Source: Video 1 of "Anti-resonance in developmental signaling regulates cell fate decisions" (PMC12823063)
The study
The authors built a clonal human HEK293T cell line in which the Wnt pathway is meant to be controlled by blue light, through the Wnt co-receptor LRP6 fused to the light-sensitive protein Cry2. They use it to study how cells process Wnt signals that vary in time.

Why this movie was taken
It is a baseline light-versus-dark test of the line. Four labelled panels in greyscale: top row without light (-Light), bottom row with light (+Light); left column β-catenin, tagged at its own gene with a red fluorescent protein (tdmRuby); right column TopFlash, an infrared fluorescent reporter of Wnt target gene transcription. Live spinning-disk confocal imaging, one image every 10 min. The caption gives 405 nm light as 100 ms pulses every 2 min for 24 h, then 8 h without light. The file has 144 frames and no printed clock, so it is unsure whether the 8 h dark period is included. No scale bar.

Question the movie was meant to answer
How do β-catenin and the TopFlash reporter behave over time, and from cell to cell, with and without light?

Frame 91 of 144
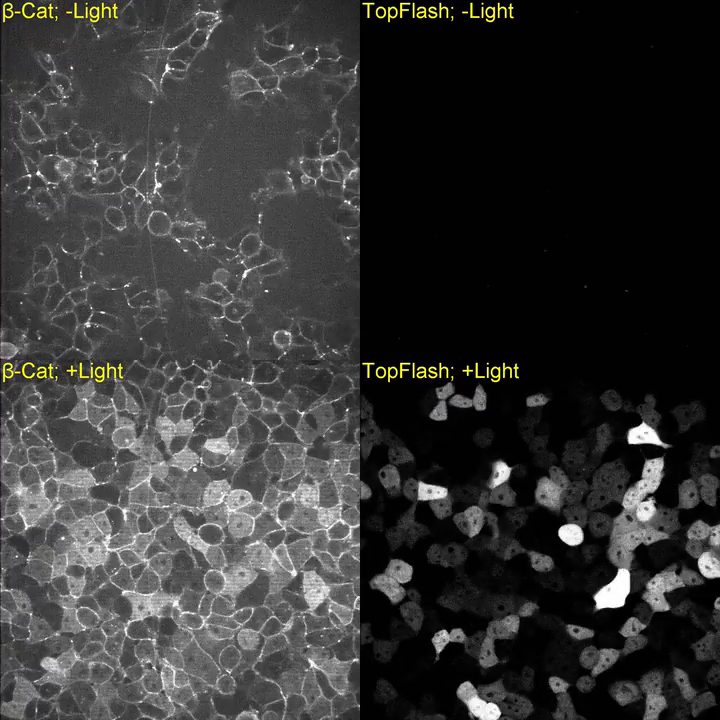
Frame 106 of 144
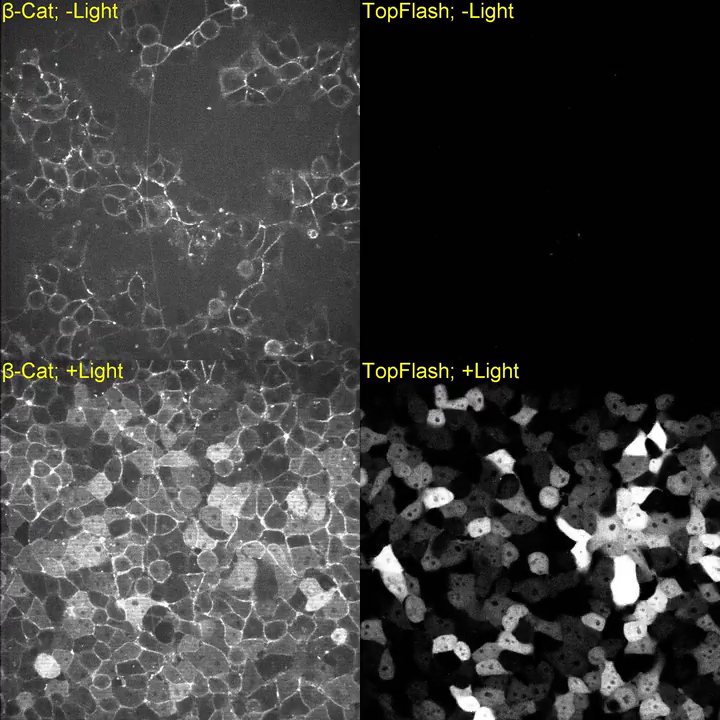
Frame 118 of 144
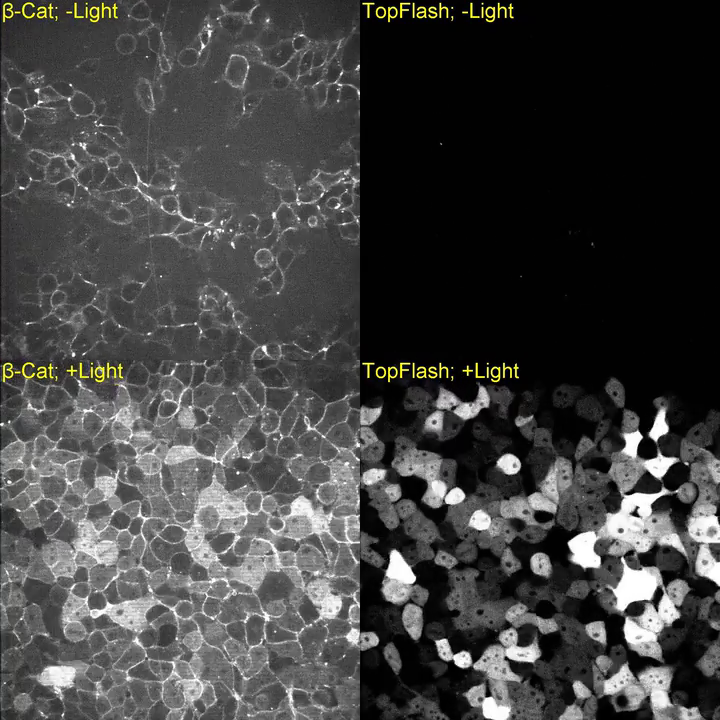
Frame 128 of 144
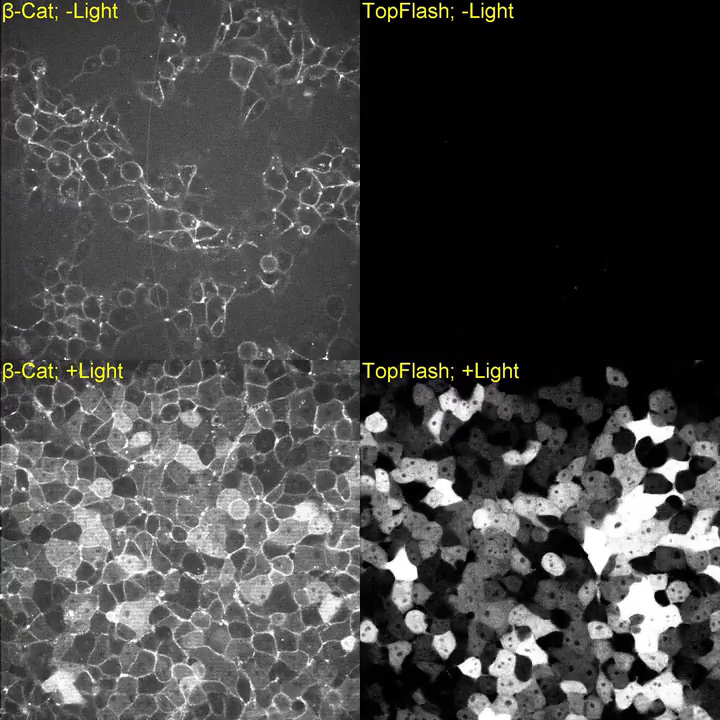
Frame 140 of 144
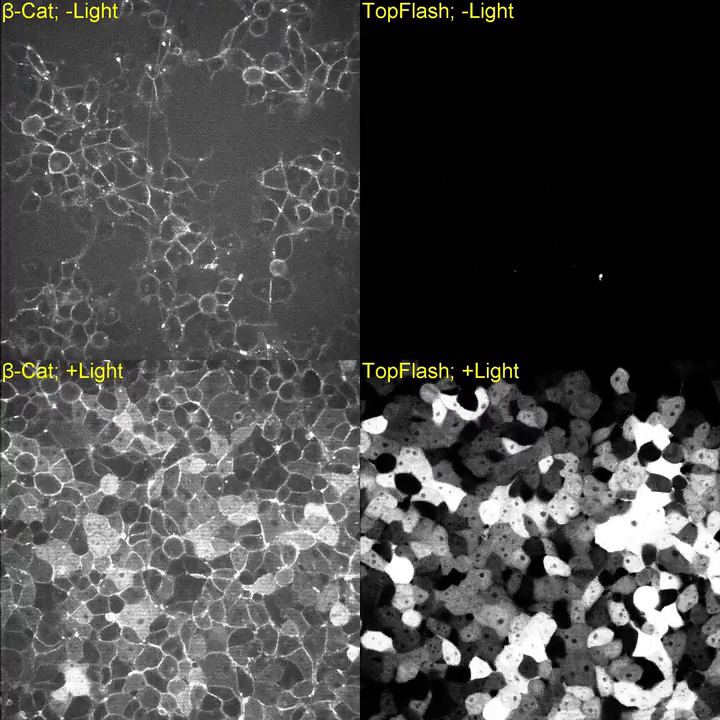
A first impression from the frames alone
A cell, or pair of daughters, with extreme β-catenin but little TopFlash for many hours. The cell becomes one of the brightest β-catenin objects by about 16 h, changes from round to broad and angular by about 19.5 h, and stays bright to the end over low TopFlash. Its later spread shape argues against a simple corpse. More than 7 h should allow reporter maturation, so low output suggests a silenced or lost reporter, poor nuclear entry or TCF activity, or β-catenin held in an inactive form. It is the opposite of the first responder and shows that the mismatch runs both ways.

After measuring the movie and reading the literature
Β-catenin-packed cell whose Wnt reporter stays dark
In the lit culture one cell fills with β-catenin and keeps changing shape for about eight hours, yet its Wnt reporter stays essentially off; the cause is untested, a lost or silenced reporter is the likeliest reason, and the paper's own figures already show similar cells without comment.

The observation holds for one cell in one movie; its cause is untested. No constitutive marker, endogenous target gene, nuclear marker or viability dye is available, so the first reader's mechanisms cannot be told apart here.

Near the lower-left of the lit field a cell brightens in β-catenin over frames 88-95 to the top of the display range and stays there to frame 144, about eight hours. Its TopFlash core sits at the display floor through frame 114 and reaches only 2-5 afterwards, while the field median climbs from 14 to 90. The apparent late rise in the whole-cell mean is overlap with bright neighbours; contours enclose a black core. The cell is compact at first, then spreads and becomes lobed. At frame 144, 2 of 23 β-catenin-bright objects are at TopFlash 5 or less: this cell and the lobe touching it.

The same measurement finds a response elsewhere. A cell with equal β-catenin goes from TopFlash 1 at frame 92 to 22 at frame 120 and 56-70 near the end. Focus, time and display would therefore have allowed one. But two of four hand-picked bright comparison cells are weak as well, ending at 7 and 17, and dark segments fall from 18% to 7.5% with weak overall correlation (rho 0.10-0.17). The target is the extreme of a loose coupling, not proof of a separate class.

I favour a silenced, lost or incompetent reporter (about 50%). The line was sorted tdIRFP-positive and cloned, with no continuing reporter selection described. The flow plot leaves about 28% outside the TopFlash-high gate, though those cells do not have extreme β-catenin. The CHIR image contains very bright β-catenin cells with little TOPFlash. Transgene silencing in HEK293 is documented. A slow or weak responder is about 20%.

An abnormal red cell is another 20%. A similar round, TopFlash-dark object is at the left edge from the first frame, before light could act, until about frame 54, so extreme red signal need not mean Wnt-stabilised β-catenin. Later spreading argues against a corpse only. Inactive β-catenin is about 8%.

The paper mentions heterogeneity in general terms, plots the two reporters' traces unpaired and shows comparable cells in a supplement without remark. Fig 2-S1 and Appendix 3 were not opened. Earlier HEK293 work reports that transcription does not follow β-catenin level. What is left as new is the time course of one such cell: a caution that a dark TopFlash cell may not mean low β-catenin.

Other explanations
1. Abnormal red-bright cell: light-independent tdmRuby excess, autofluorescence, stress or dying (about 20%). For: 1 similar round object (β-catenin 225-245, TopFlash 1) from frame 1 to about 54, before any light response; the target starts round, overlies other cells and shows no distinct membrane or nucleus. Against: it spreads and keeps changing shape for 5 h; small dark spots, possibly nucleoli, at frames 140-142. No viability test.
2. Slow or weak end of a continuous response (about 20%). For: (202,181) ends at 7 and (105,124) at 17 despite β-catenin ~230; segments at floor fall 18% -> 7.5%; target itself 1 -> 2-5. Against: lowest of the bright objects after 8 h at near-maximal β-catenin, and its small rise may be neighbour blur. The β-catenin history of the matched cell before frame 88 is not known, so the matching is by level, not by onset time.
3. β-catenin inactive, held out of the nucleus, or lacking TCF/co-factors (about 8%). Nothing here tests it; not excluded.
4. Focus, registration or scaling artefact (about 2%). Channels share outlines and nucleoli, and neighbours are sharp in TopFlash there. Low TopFlash is clipped by the display, so 'zero' output cannot be claimed.

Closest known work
Nearest: PMC12823063 (source, opened): same line; Fig 1-S1B already shows β-catenin-bright, TOPFlash-dark cells under CHIR. Left as new: only that one such cell is followed in time, under light, for about 8 h.
PMC5161448 (opened, passages): live HEK293 YFP-β-catenin with cyclin D1 MS2; output follows the rate of change, not level, of nuclear β-catenin. Same: level and output dissociate. Differs: endogenous target; the target cell here rose fast (frames 88-95), so that rule would predict output, which was not seen.
PMC9457612 (opened, passages): tdmRuby3-β-cat 293T cells and pPig_8XTOP_tdIRFP; non-responding cells keep puncta and do not accumulate β-catenin. Differs: here β-catenin is high.
PMC7014047 (opened, passages): HEK293 GFP transgene ~50% to ~2% positive over ten passages. Same kind of mechanism, different transgene.
PMC3869926 (opened, passages): silencing of reporter transgenes, reduced by piggyBac plus insulators; other cell types.
PMC2826402 (opened, passages): Tcf reporter with constitutive mCherry to tell non-responding from uninfected cells, the control missing here.

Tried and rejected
Focus/registration artefact: rejected by contour overlay and sharp neighbouring TopFlash cells. TopFlash truly rising: whole-mask means of 5-14 were overlap; core stays 1-5. Simple corpse: weakened by spreading, but an abnormal cell is not excluded. Same object as the early blob: no continuous link; blob last near (25,154) at frame 54, target near (49,300) at frames 88-91. Daughter pair: not demonstrable. Off/on class of reporter-dark cells: not established, since comparison cells grade from 7 to 178. Dark field: bright objects only at frame 1 and a 69-96 px body at frames 121-125, no large β-catenin-filled cell in the frames sampled. Grid and watershed correlations are crude (no nuclear marker) and are context only.

